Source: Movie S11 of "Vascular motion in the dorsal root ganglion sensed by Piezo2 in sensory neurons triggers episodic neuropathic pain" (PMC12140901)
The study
The authors examine sensory neurons and small blood vessels of the mouse dorsal root ganglion (DRG) in a neuropathic pain model, spared nerve injury (SNI), in which two of the three branches of the sciatic nerve are tied and cut.

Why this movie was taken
It belongs to experiments on whole DRGs removed from the animal, so there is no blood flow, although vessels keep some red blood cells. The DRG comes from an SNI mouse and is perfused with oxygenated artificial cerebrospinal fluid at 35-36 °C. Sensory neurons express the calcium indicator GCaMP6s (green, brighter when calcium rises). A fine polished glass pipette (about 5 µm) is used to press gently on a small blood vessel. Single panel, widefield fluorescence, 10x or 40x water immersion lens (which one is not stated). "B.V." presumably labels a blood vessel; in the paper's stills from this movie, * marks the poking site. Imaging was typically 1.25-1.67 Hz; no clock or scale bar is seen in the frames supplied.

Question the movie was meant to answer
What, if anything, happens in the neurons and in the vessels when a small blood vessel is poked, where and when?

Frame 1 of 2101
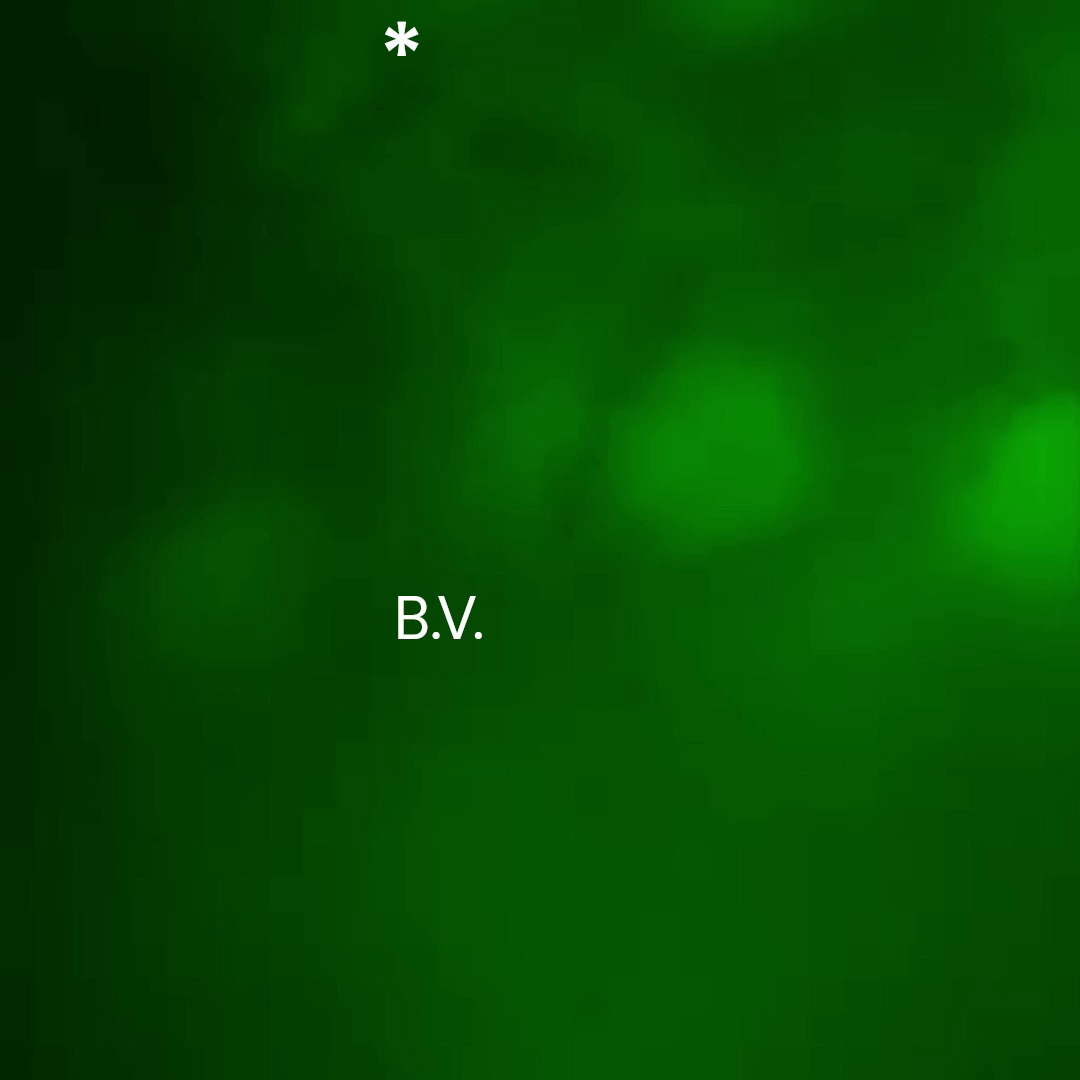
The dorsal root ganglion packs sensory neuron cell bodies, each wrapped in satellite glia, among a dense capillary bed that encircles the somata in other mouse work [PMC2289805]; its vessels are built from endothelium and contractile mural cells (pericytes or smooth muscle). A DRG neuron normally fires at its peripheral ending and sends the spike past the soma to the spinal cord. After nerve injury, some somata are known to fire spontaneously within isolated whole ganglia [PMC3152901], and spikes let calcium in through voltage-gated channels, which GCaMP6s reports. The experiment asks whether deforming a vessel wall makes the vessel respond and whether neurons follow. Because blood flow is absent, any response must come from the wall, the push itself or local signals, rather than from flow.

In this first frame, two rounded somata stand out moderately bright, with a few much fainter ones, including one on the other side of the B.V. label. The brighter pair may hold more calcium or simply express more GCaMP6s or lie nearer focus; one frame cannot separate these. No vessel can be identified beside the label: in the study's companion isolated-ganglion recording the labelled vessels are thin tubes brighter than the tissue, and none is visible here. No pipette contact is evident, so I take this as the provisional baseline.

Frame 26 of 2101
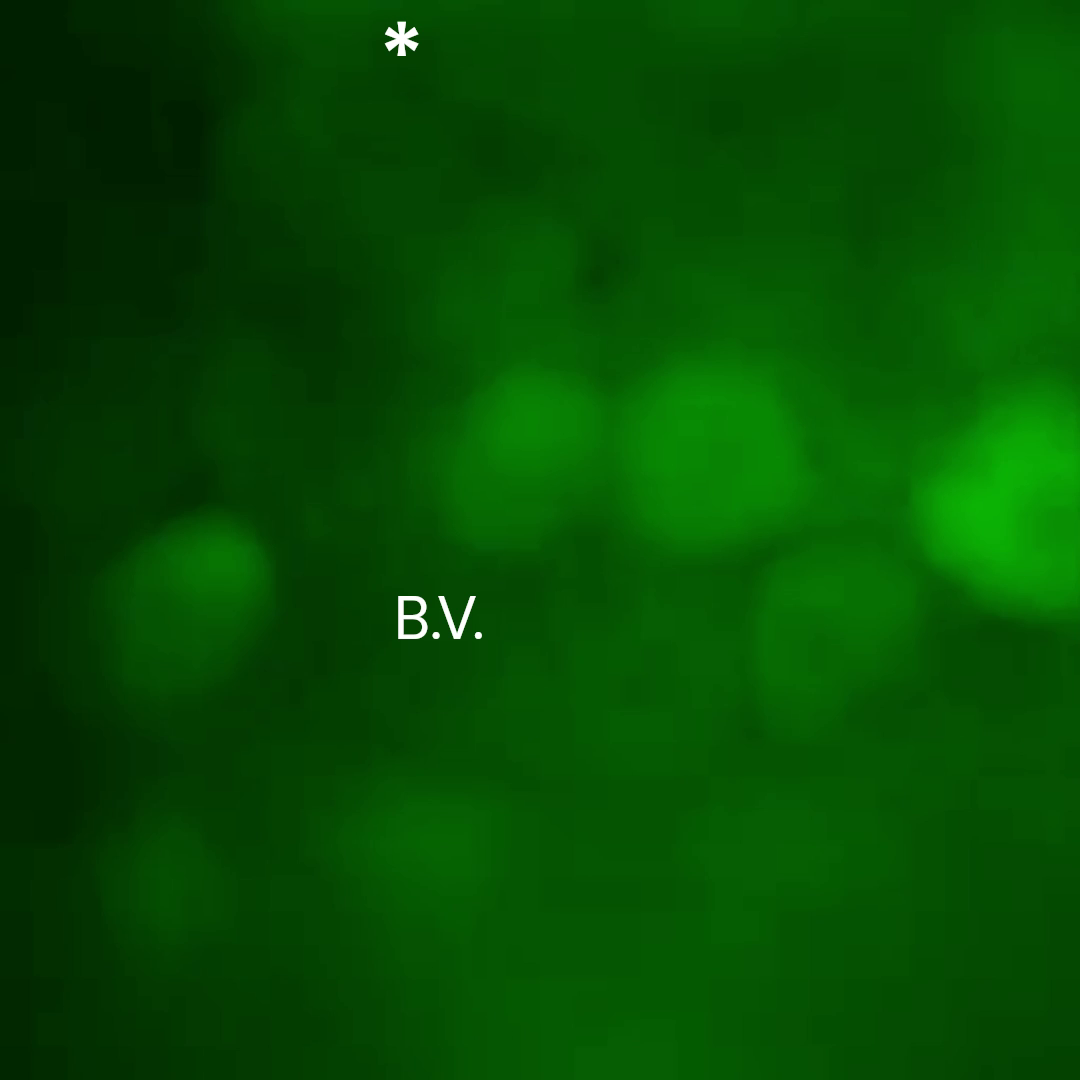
The neurons show no convincing calcium response here. Somata on both sides of the B.V. label become crisper together, and several that were barely detectable now have outlines, including the one beside the label and fainter ones farther from the asterisk. They do so gradually and then hold steady. Calcium entering with spikes would brighten individual cells without sharpening their borders, so a change in focal depth explains this better, whether from refocusing or slight tissue movement.

The sharper view shows the neurons' resting state: the brightest soma has a dimmer interior patch, probably its nucleus, from which GCaMP6s is largely excluded, while its neighbours stay dim, consistent with low calcium, low expression or greater depth. The dim corridor between the somata shows no tube or wall, so a vessel there, its movement or its narrowing cannot be judged. This view, rather than the first frame, is the better baseline for judging the poke.

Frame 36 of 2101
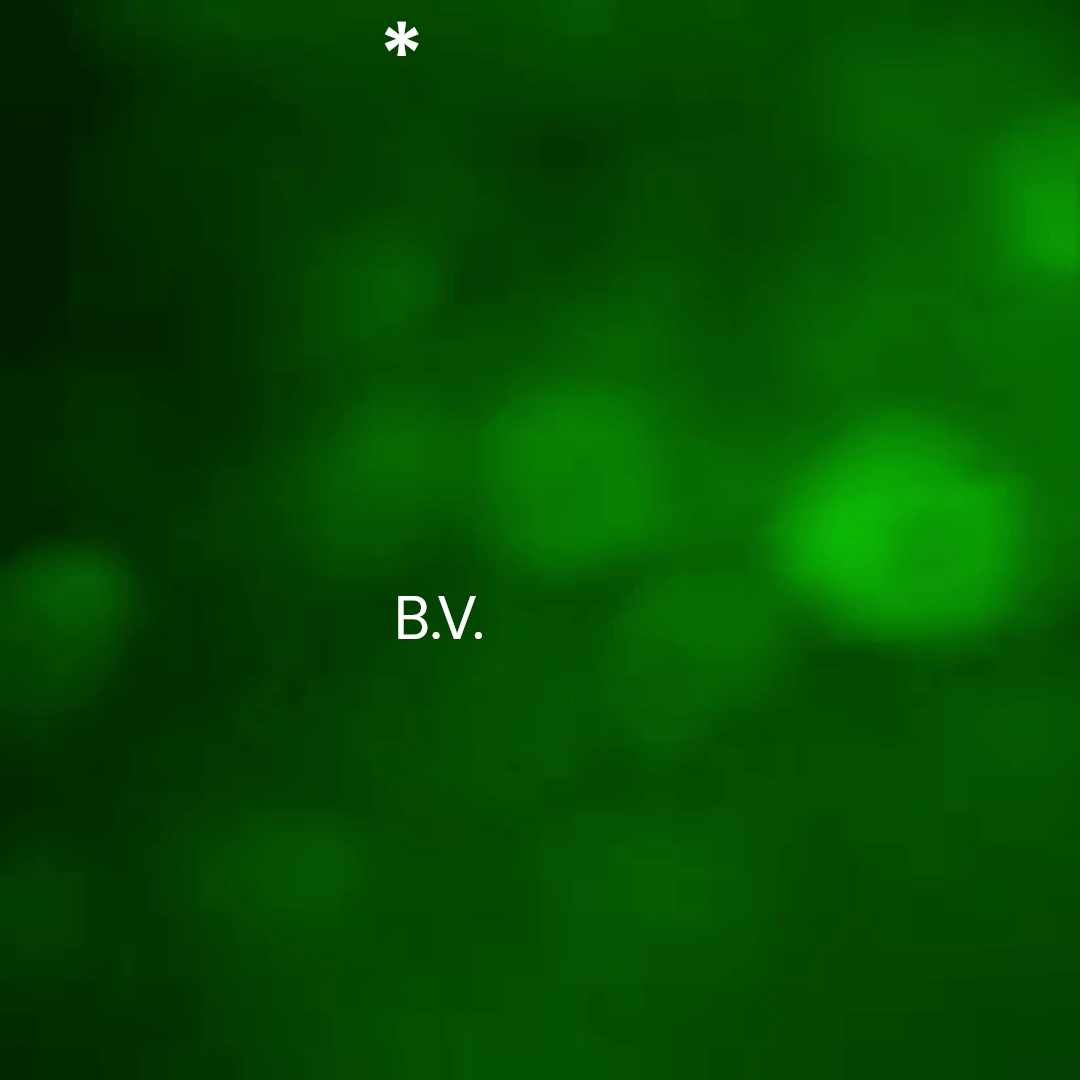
The ganglion has been displaced as a whole, and the neurons show no calcium response that I can separate from that movement. Between frames 28 and 31, all the somata I can follow shift together by most of a cell diameter, keeping their spacing, and then hold still. A gentle push on one vessel should stretch nearby tissue more than distant tissue, so repositioning or whole-ganglion slippage is likelier, though contact outside the view remains possible.

The brightest neuron is now wholly visible, with GCaMP6s surrounding its dim, probably nuclear, interior at about its earlier brightness. A further bright soma has been carried into view rather than activated. Several neighbours look softer or fainter and one smaller soma clearer, fitting a change in depth.

The labels stay fixed while the tissue moves, so they cannot mark one piece of tissue throughout. No vessel constriction can be judged, and this settled position is the baseline to use.

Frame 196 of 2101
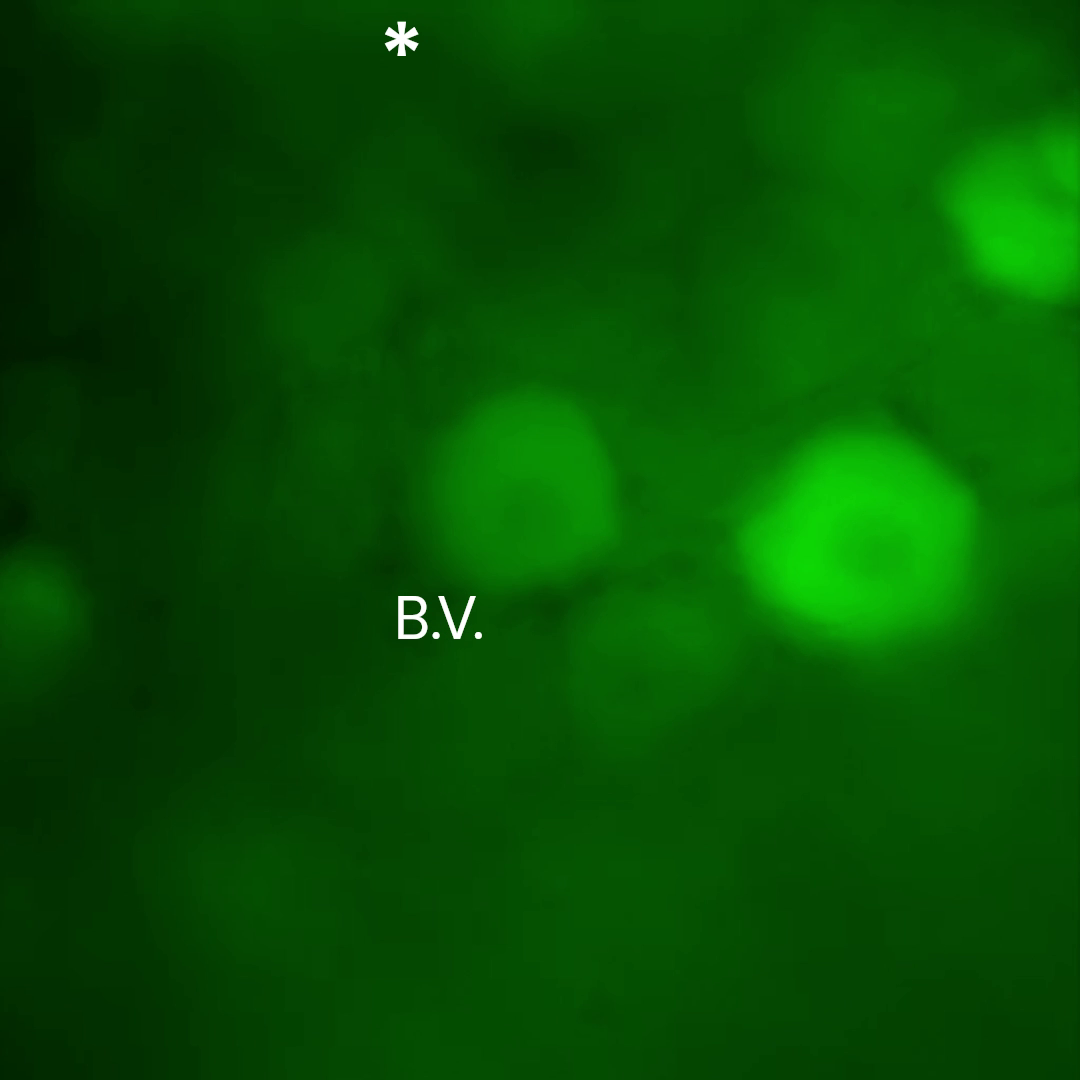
Two neurons may be slowly gaining calcium, but no poke-evoked response is evident. After the somata sharpen together by frame 63, the tissue stays nearly still to frame 169. Over that stretch the brightest soma brightens gradually, as does the one at the edge of the view, while the paler soma between the brightest cell and the B.V. label changes little. That selectivity hints at low-rate spiking or slow calcium entry in particular cells, as injured neurons can show without stimulation. Slow focal drift remains a strong alternative, because GCaMP6s brightens without the abrupt rise and decay of a burst, and a dim, probably nuclear centre becomes clearer.

By frame 196 the somata have shifted together again, bringing more of the edge cell into view, so the frame 36 position was not a lasting baseline. The sharper focus reveals dark, speckled strands between somata, probably small vessels with retained red cells, but no wall constriction can be made out.

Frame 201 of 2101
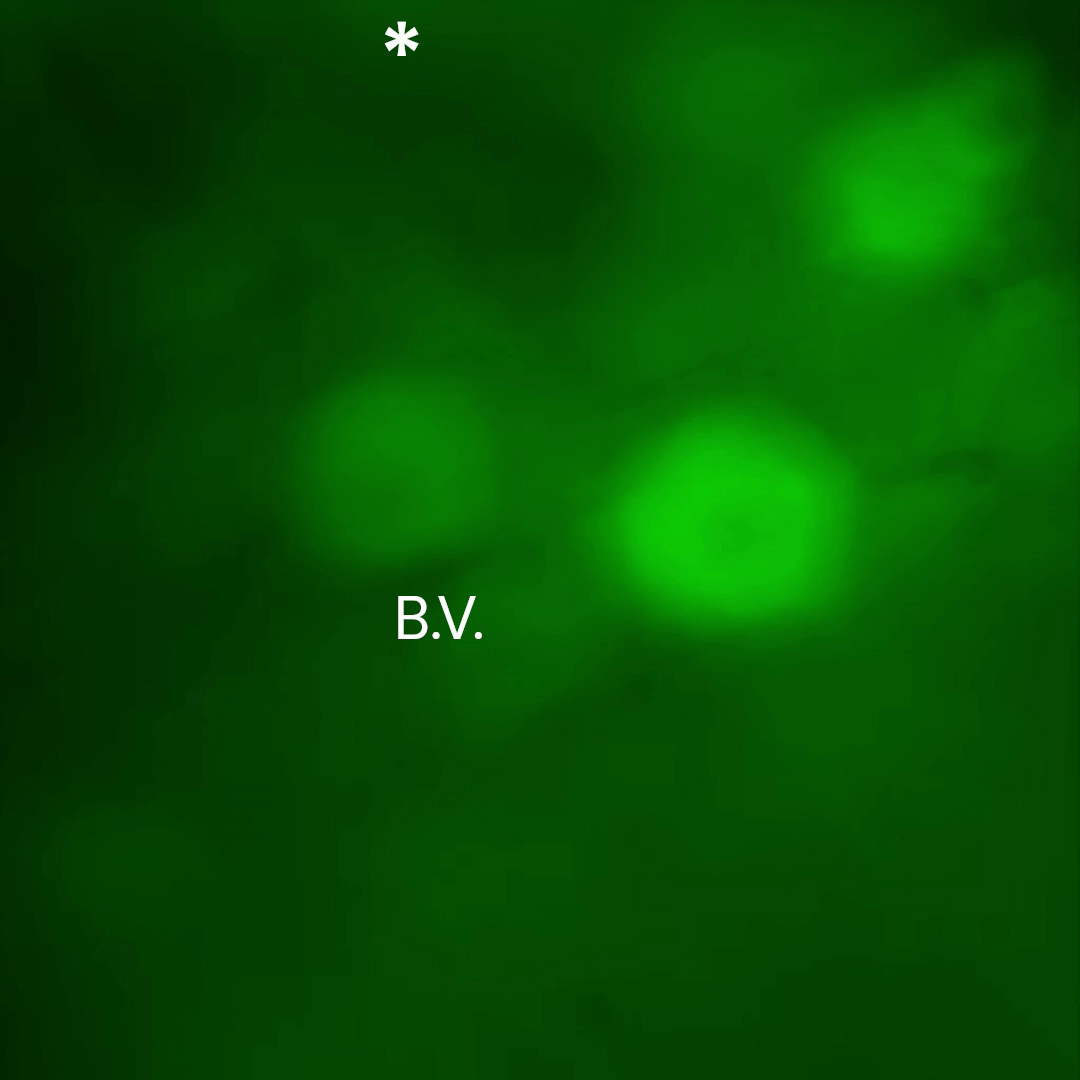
The ganglion has slid again as a block, and no neuron shows a calcium response separable from that movement. Between frames 196 and 199 the followable somata travel together by about half a cell diameter, nearly keeping their spacing, then hold almost still to frame 201. A gentle push on one vessel should distort nearby tissue most, so repositioning or slippage of the whole DRG still fits better, although pipette contact outside the view cannot be ruled out.

The brightest soma blurs and loses contrast around its probable nucleus, while the edge cell and the paler soma look dimmer and softer, as expected if they have left the focal plane. Such an abrupt, shared loss is unlikely to be calcium being pumped out of each cell. It also weakens my earlier suggestion of slow calcium gain, because focus alone can change GCaMP6s brightness noticeably here. The probable vessel strands move with the somata but are too blurred to show constriction.

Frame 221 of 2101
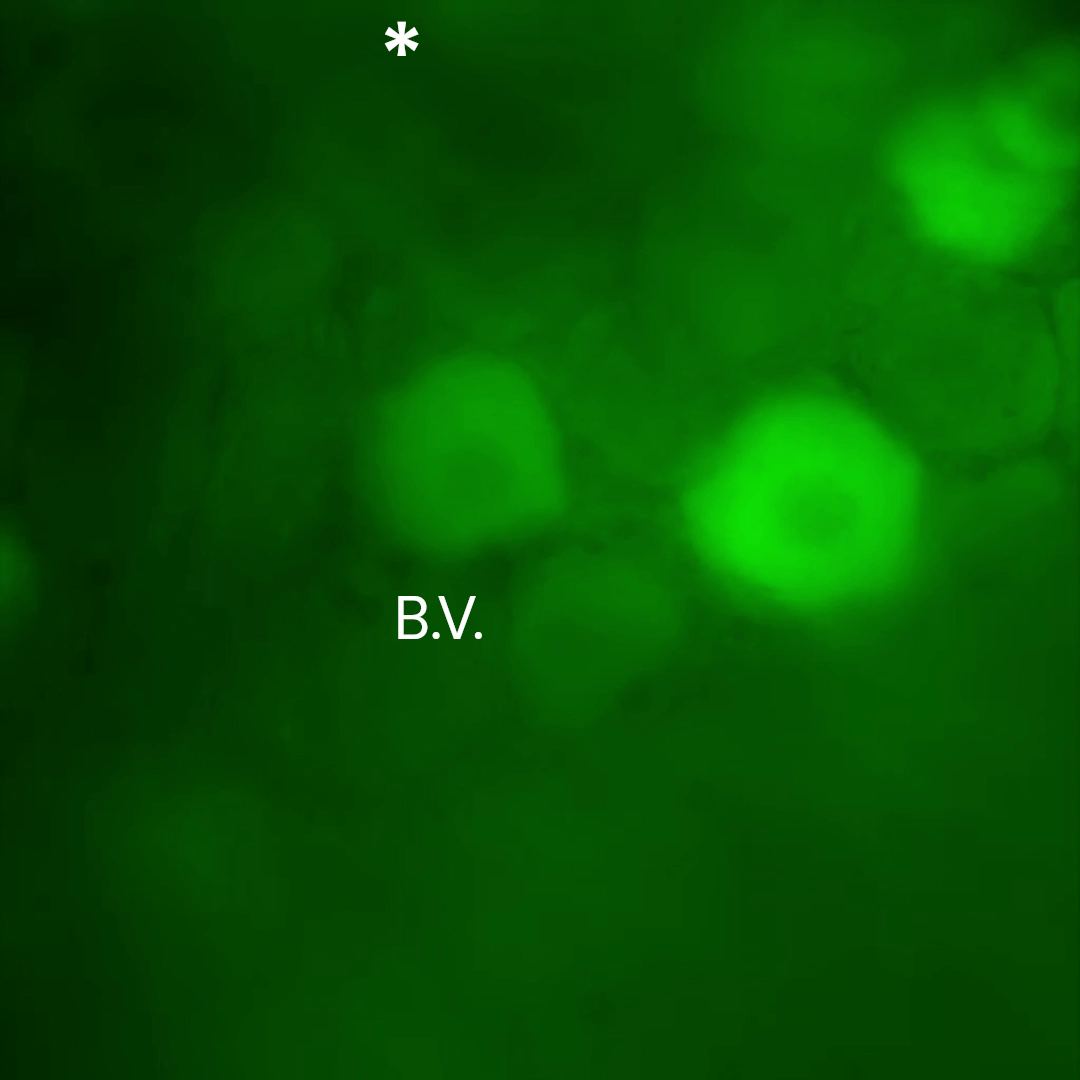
The neurons still show no calcium response that stands apart from movement, but the ganglion now recoils. The followable somata move back together by about a third of a cell diameter, recovering somewhat over half of the abrupt slide that preceded this interval, in small steps and then a larger one by frame 221. Partial spring-back is what soft tissue would do after being pushed and let go, so contact by the pipette or handling of the preparation fits better than simple drift; the tool itself is not visible, and near and distant somata moved alike.

The cells sharpen, blur and sharpen again together, and their brightness follows: the brightest soma, the paler one and the edge cell all look stronger when crisp and weaker when soft. GCaMP6s reporting spikes would change cell by cell without redrawing every border, so this is tissue or focus moving in depth. The sliver at the opposite edge is a soma carried back into view rather than activated.

The crisper view adds anatomy: the paler soma shows a dim, probably nuclear interior, and the edge "cell" looks like two adjoining profiles, correcting my earlier reading. Dark seams outline a large dim soma beside the brightest one; they may be capillaries or the satellite-glial and connective-tissue boundary. I see no pipette contact or wall constriction.

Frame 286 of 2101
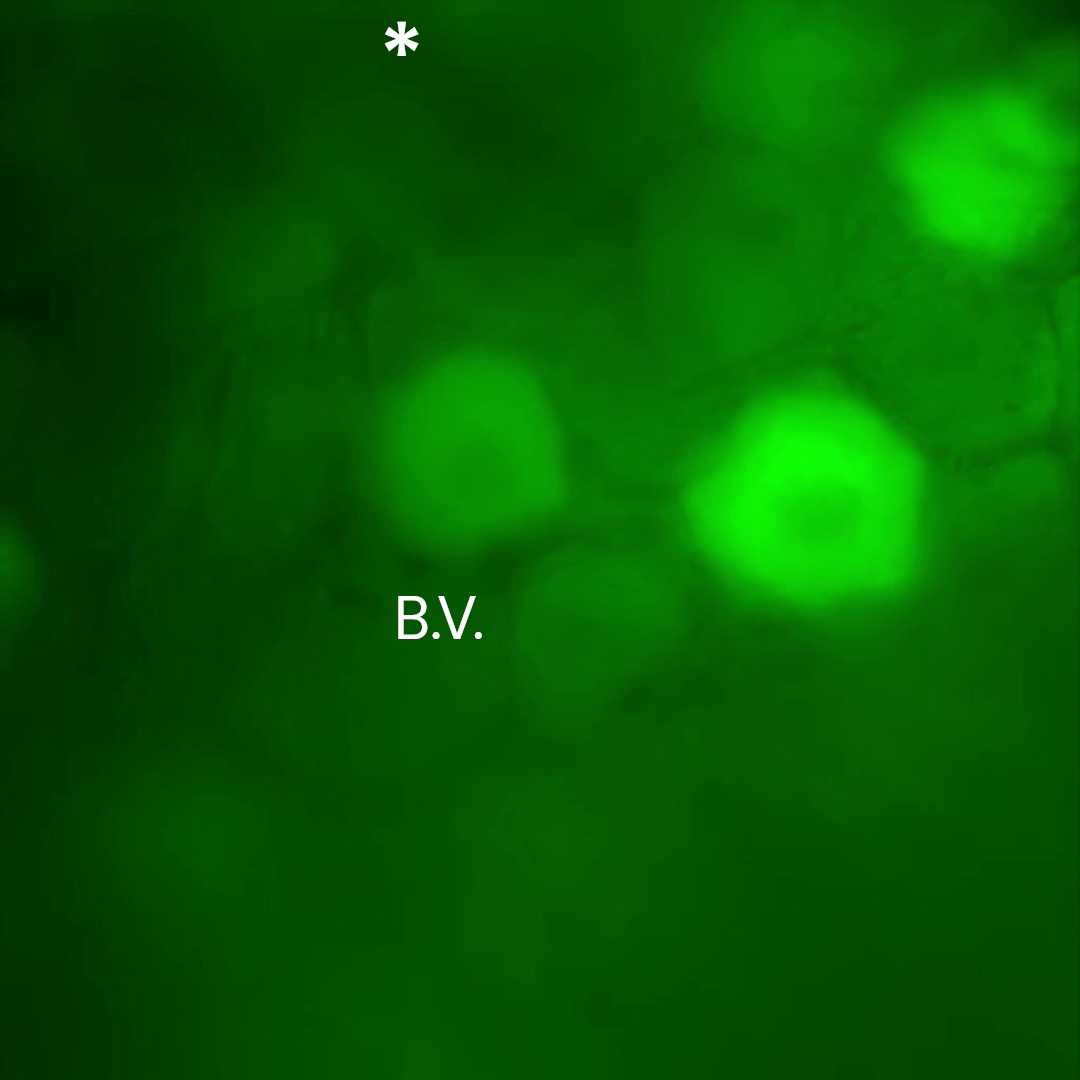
The neurons show no calcium response that can be separated from focus and illumination, and nothing yet identifies a response to the poke. Around frame 243 the brightest soma loses its nuclear outline while the edge cell becomes a clear ring, and both are back by frame 253. Opposite changes in sharpness mean the two somata lie at different depths and the focal plane passed between them; neither fired detectably. That view also refines my last note: one edge profile is a complete soma with its own probable nucleus, overlapped by a second profile at another depth.

With the tissue then nearly still, the whole field brightens by roughly a tenth between frames 277 and 286. The brightest, paler and edge somata, the haze and the darkest cell-poor region all rise by about the same fraction. Calcium entry would spare the cell-poor region and differ between neurons, so a change in illumination or display explains this step, even though it is most eye-catching in the brightest soma. The dark seams stay put, with no visible vessel constriction.

